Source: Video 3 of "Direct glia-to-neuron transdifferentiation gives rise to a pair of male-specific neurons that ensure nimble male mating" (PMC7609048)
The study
The authors characterise the PHDs, a left-right pair of neurons in the tail of adult male C. elegans, and ask where they come from, how they are wired, what activates them and what they do in mating.

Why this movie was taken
It is one of a set of recordings of PHD activity in males glued to an agarose pad without anaesthetic, with no stimulus applied. This male is an unc-51 mutant (lethargic) that also expresses a histamine-gated chloride channel in muscle (myo-3 promoter, HisCl1 with mCherry) and was treated with 20 mM histamine to silence muscle; the label reads "silenced muscle". One field is shown in two channels: left, GCaMP6f (calcium sensor, brighter when calcium rises), with "PHDs" labelled; right, RFP, made from the same oig-8 transgene as a calcium-independent reference. The mCherry of the muscle transgene is also red. Recorded at 20 fps, played at 100 fps; printed clock 0 to 101 s. No scale bar.

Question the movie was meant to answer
What does the calcium signal in the PHDs do over time when muscle is silenced?

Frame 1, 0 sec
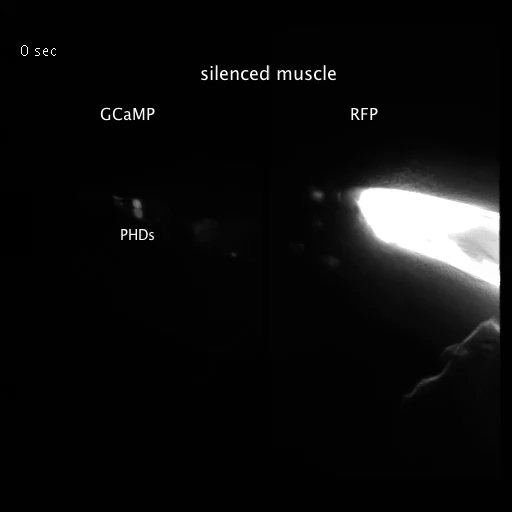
The PHDs are a left-right pair of ciliated neurons in the male tail. Other work shows that they arise at puberty, when phasmid socket glia convert directly into neurons. They wire into the male mating circuit, where a proprioceptive role has been proposed: tail muscle contraction would bend or strain the tissue, a mechanically sensitive PHD process would depolarise, and calcium would enter. This glued male, given no stimulus, tests that link. Histamine opens HisCl1 chloride channels in muscle, which should hold it near rest, and unc-51 further weakens movement. PHD transients that depend on muscle-driven movement should shrink or vanish, whereas intrinsic or synaptically driven activity could persist.

At time zero, GCaMP6f shows two adjacent PHD cell bodies, with a faint process running toward the tail tip. Both cells therefore express the sensor and give a detectable signal, but one frame cannot tell resting calcium from an event in progress. The intense red signal tapering toward the tail is mostly muscle mCherry, confirming that the channel transgene is expressed, though not that contraction has stopped. It is saturated and probably hides the PHDs' own RFP, so the calcium-independent reference is hard to judge by eye here. The weak red spots beyond the muscle's end remain unidentified.

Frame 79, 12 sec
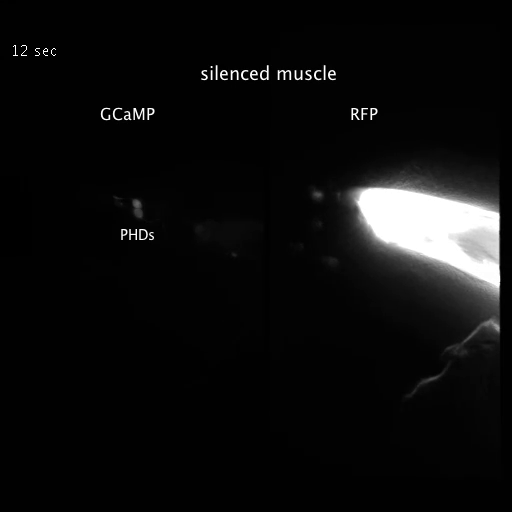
Neither PHD shows a calcium transient over these 12 seconds: no cell body flares, and the process toward the tail tip does not brighten. Both are already losing signal, however, about a fifth in the brighter cell body and a tenth in its partner, with no step or rebound. The process loses about a fifth. This could be calcium settling to a lower level after the light came on or the sensor bleaching, and the PHDs' RFP is too obscured to separate the two by eye. The fall is too slow to be recovery from one brief event, so the first frame probably did not catch the peak of a short transient, but it need not show resting calcium either.

The muscle stays still. The edge of its mCherry signal keeps its shape and position, as expected if histamine-gated chloride current is holding it near rest, though glue and the unc-51 background also limit movement. With little muscle-driven strain, a proprioceptive PHD would have little to report, so the absence of transients fits that model. Twelve seconds is still too short to exclude infrequent intrinsic or synaptically driven activity.

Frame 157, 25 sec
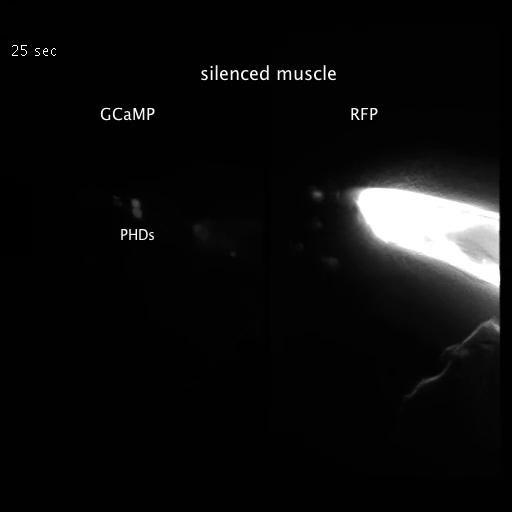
The PHDs show no calcium transient in these 13 seconds, but they keep dimming: the brighter cell body loses about a quarter of its remaining signal, its partner about a sixth, and the process toward the tail tip falls by nearly a third. GCaMP6f usually releases calcium within about a second, so a drift lasting tens of seconds is not the sensor's own recovery from a single brief event. Either calcium is slowly falling, perhaps as a weak tonic drive wanes, or the sensor is bleaching. The two cells converge in brightness, which equal bleaching alone would not produce, though a small change of focus could.

A rounded structure farther forward in the GCaMP channel does the opposite: it starts to brighten at about 20 seconds and is still rising. Its identity is unknown, so this could be calcium in another cell or tissue moving into focus; the PHDs do not follow it.

The muscle makes no twitch, but its posterior end and the PHDs begin to creep tailward, by about a tenth of a cell-body diameter, too slowly to look like a contraction. Twenty-five seconds without a transient makes frequent, large spontaneous activity less likely under these conditions. It does not show that lost muscle input is the cause: that needs comparison with males whose muscle can still contract, and histamine and unc-51 controls.

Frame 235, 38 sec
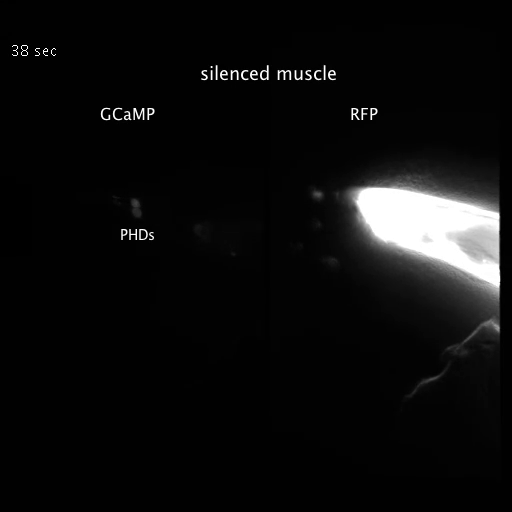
The PHDs produce no transient through a further 13 seconds: neither cell body flares, and the process toward the tail tip shows no rise. Both keep fading, but not in step: this time the dimmer cell body loses about a fifth and the brighter one less than a tenth. The structure farther forward in the GCaMP channel peaks at about 29 seconds and is back near its earlier level by 35 seconds, a slow rise and fall that neither PHD shares. It remains unidentified and may have drifted through focus.

The muscle mCherry is weakening a little, because the small dark gap inside its saturated area widens while unsaturated mCherry glow around the muscle dims by a few percent. Since mCherry does not report calcium, some photobleaching is probably occurring. Its loss is much slower than the PHDs', and it is a different fluorophore in different light, so it does not show that bleaching accounts for the GCaMP6f drift; a slow fall in PHD calcium remains possible.

The muscle outline barely moves, which argues against contraction as the source of that gap and shows no abrupt strain on the tail. Thirty-eight seconds without a PHD transient therefore still fits a need for muscle-driven input, but histamine, unc-51 or simple lack of stimulation could contribute.

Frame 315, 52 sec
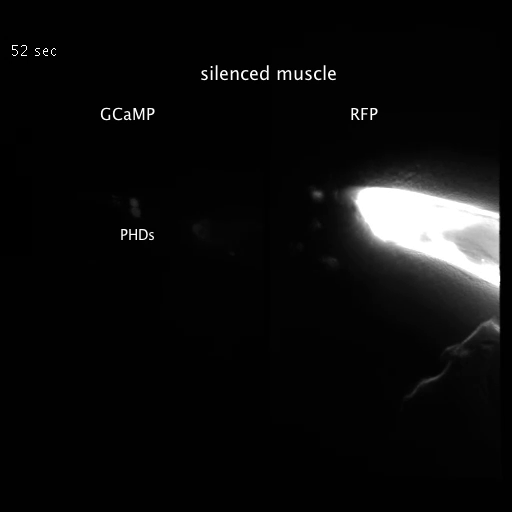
The PHDs remain without transients past the halfway point, yet this is their steepest loss so far: together the cell bodies drop by about a third in 14 seconds, and the process toward the tail tip dims in the same proportion until it is barely detectable. Neither cell body rises at any moment sampled. The rounded structure farther forward hardly changes over the same period, so the loss is not uniform across the GCaMP channel. Bleaching probably contributes, but the separate behaviour of these structures leaves room for falling PHD calcium or a change of focus.

The muscle makes no twitch, while the dim areas within its saturated mCherry enlarge slightly, which again suggests gradual fluorophore loss. Its posterior end, the tissue farther forward and the PHDs all creep tailward by a small fraction of a cell body, without any matching calcium rise. Slow relaxation of the muscle or creep in the glue could do this. The PHDs therefore probably receive little fast mechanical strain. Longer absence of transients makes frequent, strong intrinsic activity less likely in this male, and this movie alone cannot separate lost muscle feedback from other effects of histamine or unc-51.

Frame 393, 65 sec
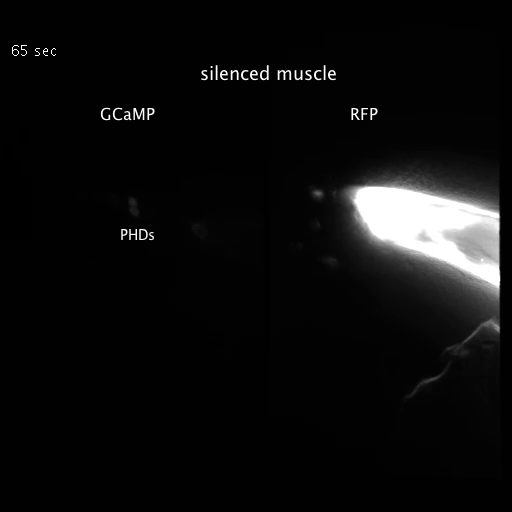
The PHDs lose about another sixth of their signal in these 13 seconds, and what little is left of the process keeps fading. One cell body brightens by about a tenth near 63 seconds and dims again within about three seconds, while its partner keeps falling. The tissue is sliding at the same time, so movement or focus explains this as well as calcium does. The posterior end of the muscle and the PHDs edge farther tailward together, and muscle farther forward shifts too. No twitch is visible, so this slow shift looks more like relaxation or glue creep than contraction.

Worms lack endogenous histamine signalling, and 10 to 25 mM histamine paralyses worms that express HisCl1 in muscle (PMC7794662), so the drug should act mainly on muscle, leaving the PHDs and their presynaptic partners able to fire. Their lack of large transients therefore probably reflects missing drive, such as movement-dependent strain, rather than direct inhibition. One caveat is unc-51 itself: it encodes a kinase needed for normal axon extension in other worm neurons (PMC3815062), so altered wiring could also quiet the PHDs. The study's recording of an unc-51 male given histamine without the muscle channel weakens that caveat: its PHDs flare repeatedly, several times more strongly than the small rise seen here.

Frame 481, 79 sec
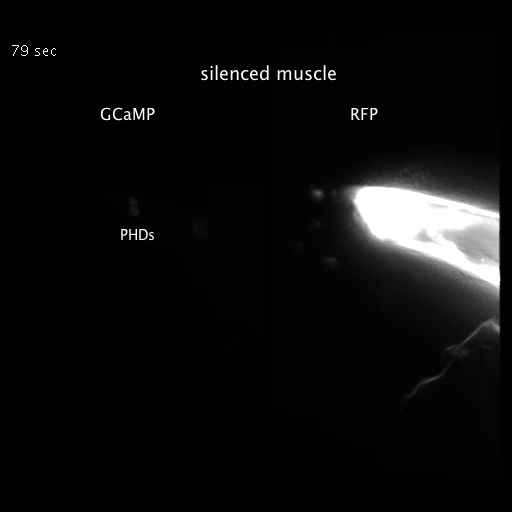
The PHDs show no transient through these 14 seconds. Neither cell body flares in the sampled frames, and both keep fading, together losing about a quarter of what remained. The tailward creep has stopped, and the muscle holds its outline with only a marginal further widening of the dim areas inside its saturated mCherry. The PHDs therefore go on dimming while the tissue is still, so the creep is not what drives the fade.

As the baseline dims, it matters whether the PHDs could still report activity. Bleaching removes some sensor molecules, but those left should still respond to calcium, and GCaMP6f is dim at rest, so a strong influx should still stand out. Small transients, however, become harder to see. Because neither PHD has given a clear response at any sampled moment, this male provides no internal proof that its neurons remain excitable; that would need a stimulus or recovery after histamine removal.

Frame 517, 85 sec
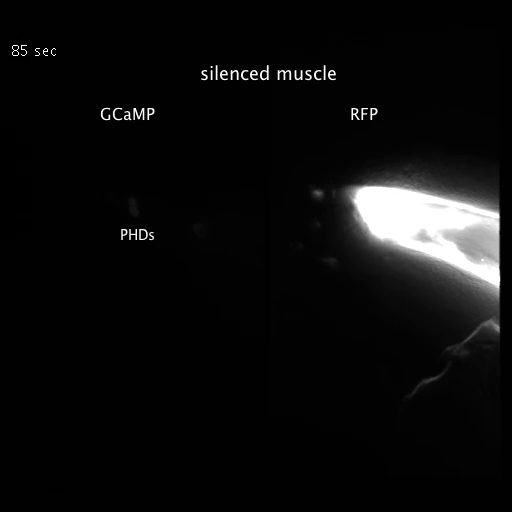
The PHDs remain silent over these six seconds: neither cell body brightens, and their faint signal slips by about a tenth. The muscle's mCherry outline is still, so the tail shows no contraction that could strain a PHD process.

By now the recording has outlasted one typical defecation cycle, which repeats roughly every 50 seconds in worms on food and begins with a contraction of posterior body muscle (PMC5295609). No such contraction has been evident at the sampled times. Histamine-gated chloride current would be expected to oppose it, although glued worms away from food may not run the cycle at all, and glue or unc-51 could mask a weak one. If the PHDs do sense tail-muscle movement, this male is probably missing even that internally generated stimulus, which would fit their continued quiet without proving the link.

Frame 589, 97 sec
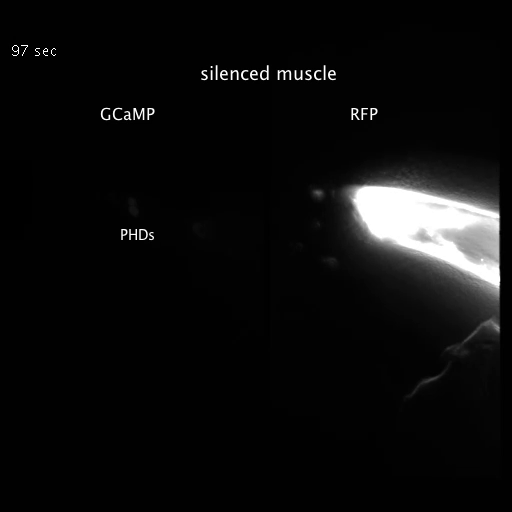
The PHDs show no transient through these 12 seconds: neither cell body brightens above its faint baseline, and together they lose about another seventh, while the dim structure farther forward stays almost level. Over the 97 seconds sampled, the initially brighter PHD has fallen to about 15% of its starting signal and its partner to about 22%, so the two now match. Bleaching probably contributes, but it does not by itself explain why the brighter cell lost more; falling calcium or a focus change could.

The muscle makes no twitch. Its posterior end and the PHDs creep slightly farther tailward, and since the start they have moved about half a cell-body diameter toward the outermost red spots, which have barely moved along that axis. The tissue between them has therefore shortened a little, slowly, without a calcium rise to match. Glued muscle could also develop tension without shortening, and no muscle calcium sensor is present to rule that out.

The simplest account is that chloride current keeps muscle from contracting, leaving proprioceptive PHDs without their usual drive. Strong, frequent activity independent of muscle seems unlikely here, and the repeated flares of the unc-51 male given histamine without the muscle channel support this reading, though one male of each kind is a thin comparison.

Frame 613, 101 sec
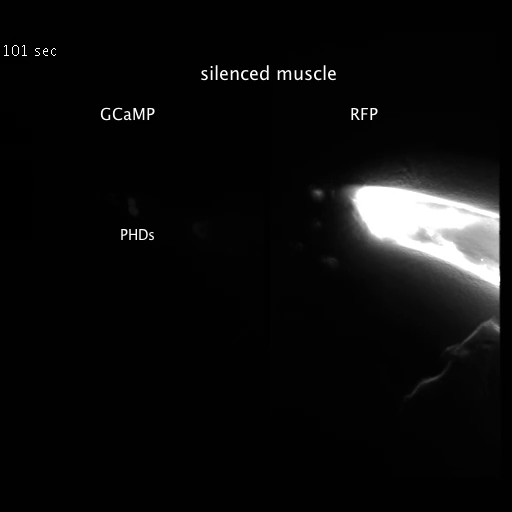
The PHDs reach 101 seconds without any clear calcium transient: over these last four seconds both cell bodies stay at nearly the same faint level, and the muscle's mCherry outline does not visibly move. Across the sampled 101 seconds, the main change in PHD signal is a slow decline of more than four fifths, larger in the cell that began brighter. Bleaching and a fall in calcium could both contribute, and this movie cannot apportion them.

The lack of transients is what the proprioceptive model predicts when muscle cannot contract, but it bears on whether PHD activity needs muscle, not on how muscle would excite it. Because myo-3 drives expression in non-pharyngeal muscle generally, histamine probably silences both body-wall and mating muscles, so the movie cannot say which would matter. Strain on a PHD process is one route; muscle movement could also excite other sensory neurons that synapse onto the PHDs. Separating these would require recording PHDs while muscle contracts but synaptic input is blocked. Muscle need not be the only drive: other work finds that PHDs also respond to a volatile sex pheromone through the receptor SRD-1 (PMC13013886), a stimulus this isolated male was not given.

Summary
PHDs are paired ciliated neurons in the male tail, proposed to sense tail movement. Muscle contraction would deform the tissue around them, depolarise the neurons and raise the calcium that GCaMP6f reports. Here histamine-gated chloride channels should hold muscle near rest.

At 0 s both cell bodies and a process toward the tail tip are visible, one cell body about 40% brighter than the other. Neither makes a large transient at any sampled time. Both fade from the first seconds, most steeply between 38 and 52 s. By 101 s the brighter cell keeps about 15% of its signal and its partner about 21%, so the two end equal. The process fades in step with the brighter cell body until it is nearly lost at 65 s. Bleaching, falling calcium and small focus changes could all contribute.

The muscle makes no visible twitch. From about 17 s its posterior end and the PHDs creep tailward together, mostly before 65 s, by about half a cell-body diameter in all, with no matching calcium rise.

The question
With muscle silenced, PHD calcium shows no large transient and the signal declines steadily. The only upward step is about a tenth, in one cell near 63 s, while the tissue was sliding. The study's other recordings show that transients would be visible: an unc-51 male given histamine without the muscle channel has repeated PHD rises of roughly 30 to 140% while its RFP changes little, and a wild-type male has even larger ones. A second silenced-muscle male shows the same steady decline, with one modest rise that coincides with a change in focus. This supports a need for active muscle and argues that neither histamine nor unc-51 alone silences the PHDs. It rests on one or two males per condition and does not test whether these PHDs could still respond.

The movie answers less well for baseline calcium. The PHDs' RFP is hidden by saturated muscle mCherry, so the decline cannot be corrected, and small transients could be missed.

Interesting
The decline may not be only bleaching. The two cells converge in brightness, which equal bleaching would not produce, while unsaturated muscle mCherry loses only about a fifth. In the unc-51 and wild-type recordings GCaMP also falls early, yet rises again after 90 s or more of light. Calcium could have begun high after mounting or at light onset and decayed. Confidence is moderate, since illumination may differ between recordings and focus could change. Delayed illumination, or a calcium-insensitive green protein, would test this.

The muscle end, the process and the PHDs shift tailward while the outermost red spots stay nearly fixed along that axis; a faint red structure next to the muscle end moves with the PHDs. The shift is fairly certain; slow muscle relaxation or glue creep could cause it. If real strain reached the PHDs, they may need faster or larger deformation. Controlled stretches at different speeds during calcium imaging would test this.

A rounded structure farther forward in the GCaMP channel brightens by roughly 40 to 50% between about 20 and 29 s, then returns by about 35 s, while the PHDs only fade. It could be calcium in another cell or tissue passing through focus; confidence in either is low. Imaging in several focal planes with a readable red reference would distinguish them.

